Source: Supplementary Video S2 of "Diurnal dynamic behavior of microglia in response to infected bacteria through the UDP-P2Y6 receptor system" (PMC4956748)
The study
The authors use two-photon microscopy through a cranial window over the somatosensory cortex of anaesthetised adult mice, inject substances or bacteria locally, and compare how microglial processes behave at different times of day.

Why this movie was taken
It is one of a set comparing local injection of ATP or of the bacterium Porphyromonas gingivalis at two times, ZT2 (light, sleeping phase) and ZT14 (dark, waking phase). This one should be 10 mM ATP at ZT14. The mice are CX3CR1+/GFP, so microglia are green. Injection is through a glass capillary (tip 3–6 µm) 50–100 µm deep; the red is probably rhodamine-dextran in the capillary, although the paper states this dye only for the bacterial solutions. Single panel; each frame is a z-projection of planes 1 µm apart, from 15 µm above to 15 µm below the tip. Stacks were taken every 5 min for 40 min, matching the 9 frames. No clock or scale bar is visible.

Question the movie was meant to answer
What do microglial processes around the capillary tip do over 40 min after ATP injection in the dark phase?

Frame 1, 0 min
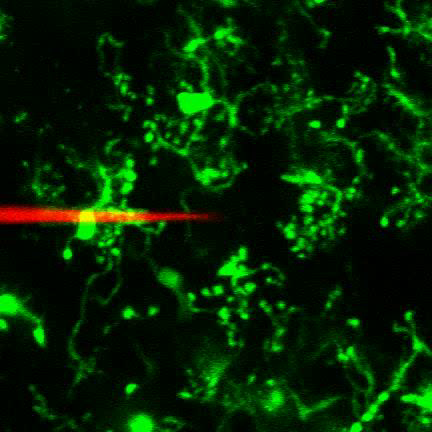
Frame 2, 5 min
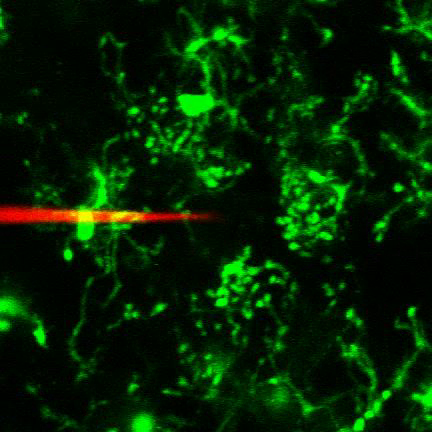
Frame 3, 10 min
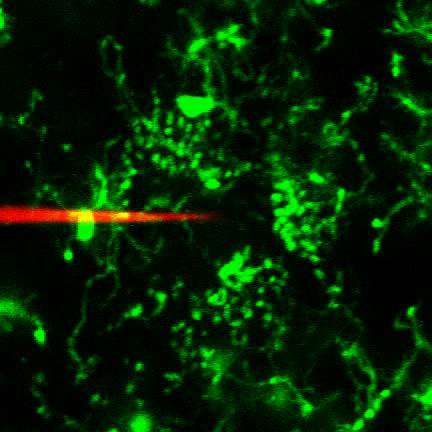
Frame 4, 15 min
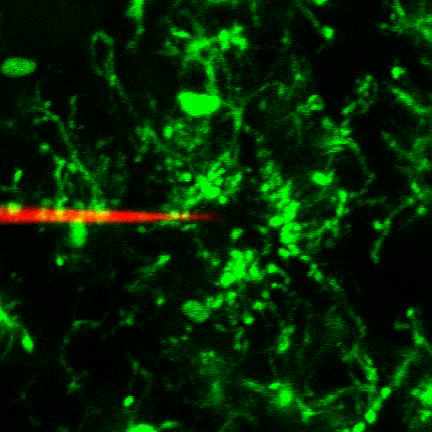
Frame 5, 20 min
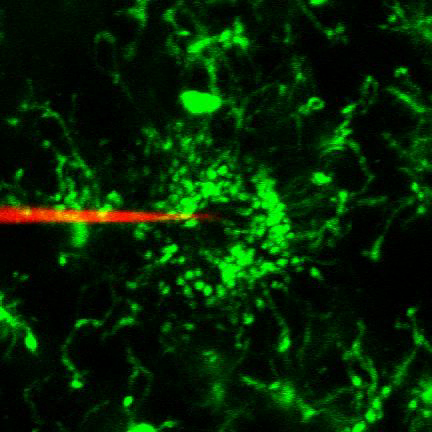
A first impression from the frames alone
Endings wait at the rim of an empty zone before they invade. In frames 1-3 bulbs become denser around the gap, but the inner edge of the group ahead moves only slightly. Clear closing follows in frames 4-5. Endings that already look activated therefore pause at a standoff distance on several sides, then enter. Inference: a saturating or repellent core (high ATP, flow or osmotic disturbance), a need for many tips to accumulate first, or receptor desensitisation and recovery could hold them there until the source decays. Late arrival alone predicts steady inward movement rather than pile-up at the rim. The 10-15 min depth shift blurs the moment of release, but the 15-25 min advance occurs in steadier tissue.

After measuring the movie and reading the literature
Endings ring the pipette; a wait is unproven
In this one movie microglial endings ring an empty zone around the ATP pipette before filling it, but the side straight ahead moves inward from the start, and the sides that do seem to hold are released just when the imaged depth changes, so a true wait is not shown.

Microglia send processes with swollen ends towards released ATP. The first reader saw such ends gather around an empty zone, wait 10-15 minutes and then invade, and suggested a repellent or saturated core.

The tests that would settle this, a dose series, an ATP sensor, raw stacks or a second ATP ZT14 movie, are not available. Any cause is therefore untested.

The ring and the empty zone are real, and the group ahead becomes denser. The wait depends on direction. In 1 of 7 sectors, ahead of the tip, the inner edge moves in during every interval, from 20.5 to 15.2 µm in ten minutes. Lower-right and upper edges are almost static, the lower and lower-left edges move outward if anything, upper-left waits one interval, and upper-right goes back and forth. Thus the claim that the group ahead barely moves is wrong, while a hold on some other sides is measurable.

That hold is hard to trust. The upper and lower-right edges sit on bright lumps that stay put, and the imaged depth changes between frames 3 and 4, when correlation drops to 0.64. Yet the lower sectors do most of their closing later, in frames 5-6, which the depth change alone does not explain.

Ahead of the tip, the edge appears slow and then fast. Flattening a 30-µm stack of a shrinking shell produces this shape at constant speed, as simulations show, and such a shell fits with 0.5-0.7 µm error against 1.2-1.5 for pause models; the outer edge there does not speed up late. But I tested this in every sector, and it is best in only one. Pause-type fits, with one extra parameter, are better in five and marginally in a sixth. Even ahead, leaving out the last point gives a 3.3 µm miss, and peak density nearly stalls between frames 3 and 4. The shell is therefore an explanation for one sector only.

No clear multi-side hold appears in 0 of 3 other movies, none of them the same condition. The source paper shows the field in Fig. 2d-f and plots occupancy within 40 µm, which cannot separate gathering from entry; Figs 1 and 6 do not show ATP injection. A ring that starts at a distance and closes at constant speed is published for laser damage (PMC6513965), and a shrinking clear area at an ADP pipette for slices (PMC6916289).

I read this as known, uneven convergence (about 55%). A true hold on some sides is possible, about 15%, but one movie with a depth change cannot show it.

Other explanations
1. True standoff on some sides, then entry, from a repellent or saturated core, flow, osmotic disturbance or receptor recovery: about 15%. For: down static or outward for 10 min at both centres, lower-right held for 10-20 min; pause fits better in most sectors. Against: the group ahead enters from the first interval, so a core acting equally in all directions is unlikely; release falls on the depth change; no dose, vehicle or sensor test in this field.

2. Depth change plus fixed structures alone account for the non-ahead sectors: about 20%. For: correlation drop at frames 3-4, static lumps in frames 2-3, upper-left and lower-left edges jumping at frame 4. Against: down and lower-right do most of their closing in frames 5-6, after the shift.

3. Real acceleration near the source: about 10%. For: inner edge 0.9-1.4 µm/min ahead in frames 4-6. Against: outer edge constant there.

4. Tips must accumulate before entry: not testable here. Crowding on a shrinking ring predicts the same densification (inference).

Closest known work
PMC6513965 (opened) is nearest: in vivo cortical photodamage; a ring of processes whose density peak approaches at constant velocity (linear R² > 0.9), an initial movement away, and a measured ring size when the frontier starts to advance. Same: ring, empty centre, advance from a distance. Differs: laser damage, about 1.6 µm/min, no ATP pipette.

PMC6916289 (opened): ADP pipette and ablation in slices, front tracked by sector, shrinking 'clear area', about 15 min for the pipette. Same readout; no standoff in passages read.

PMC7769883 (opened): ring convergence in 20-30 min in vivo and ATP puff in slices; in P2Y12 knockouts initially responsive processes stay farther away.

Left as new: at most a direction-dependent hold around an ATP pipette in one movie, unproven. PMC4634193 and PMC13476746 were seen only as search results.

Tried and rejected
- Constant-speed shell as the general explanation: rejected after testing all sectors; best in 1 of 7 with the tip as centre. My first draft gave it 70%; withdrawn.
- Moving the centre to the final pack: shell still best ahead (0.54), a line best in upper-right, pause types best in the other five (up, upper-left, lower-left, down, lower-right; margins small in up and lower-right).
- Tracking single bulbs: not attempted; 5-min spacing and many similar bulbs make identities unsafe.
- Template tracking of lumps beyond frame 3: NCC 0.71 or lower; not used.
- S1 and S3 edges centred on the tip: contaminated by green at the tip; re-centred, still noisy.
- Mean signal within 40 px of the tip lags 10 min (23, 26, 31, then 71): fits a pause or simply a distant start, so undiagnostic.

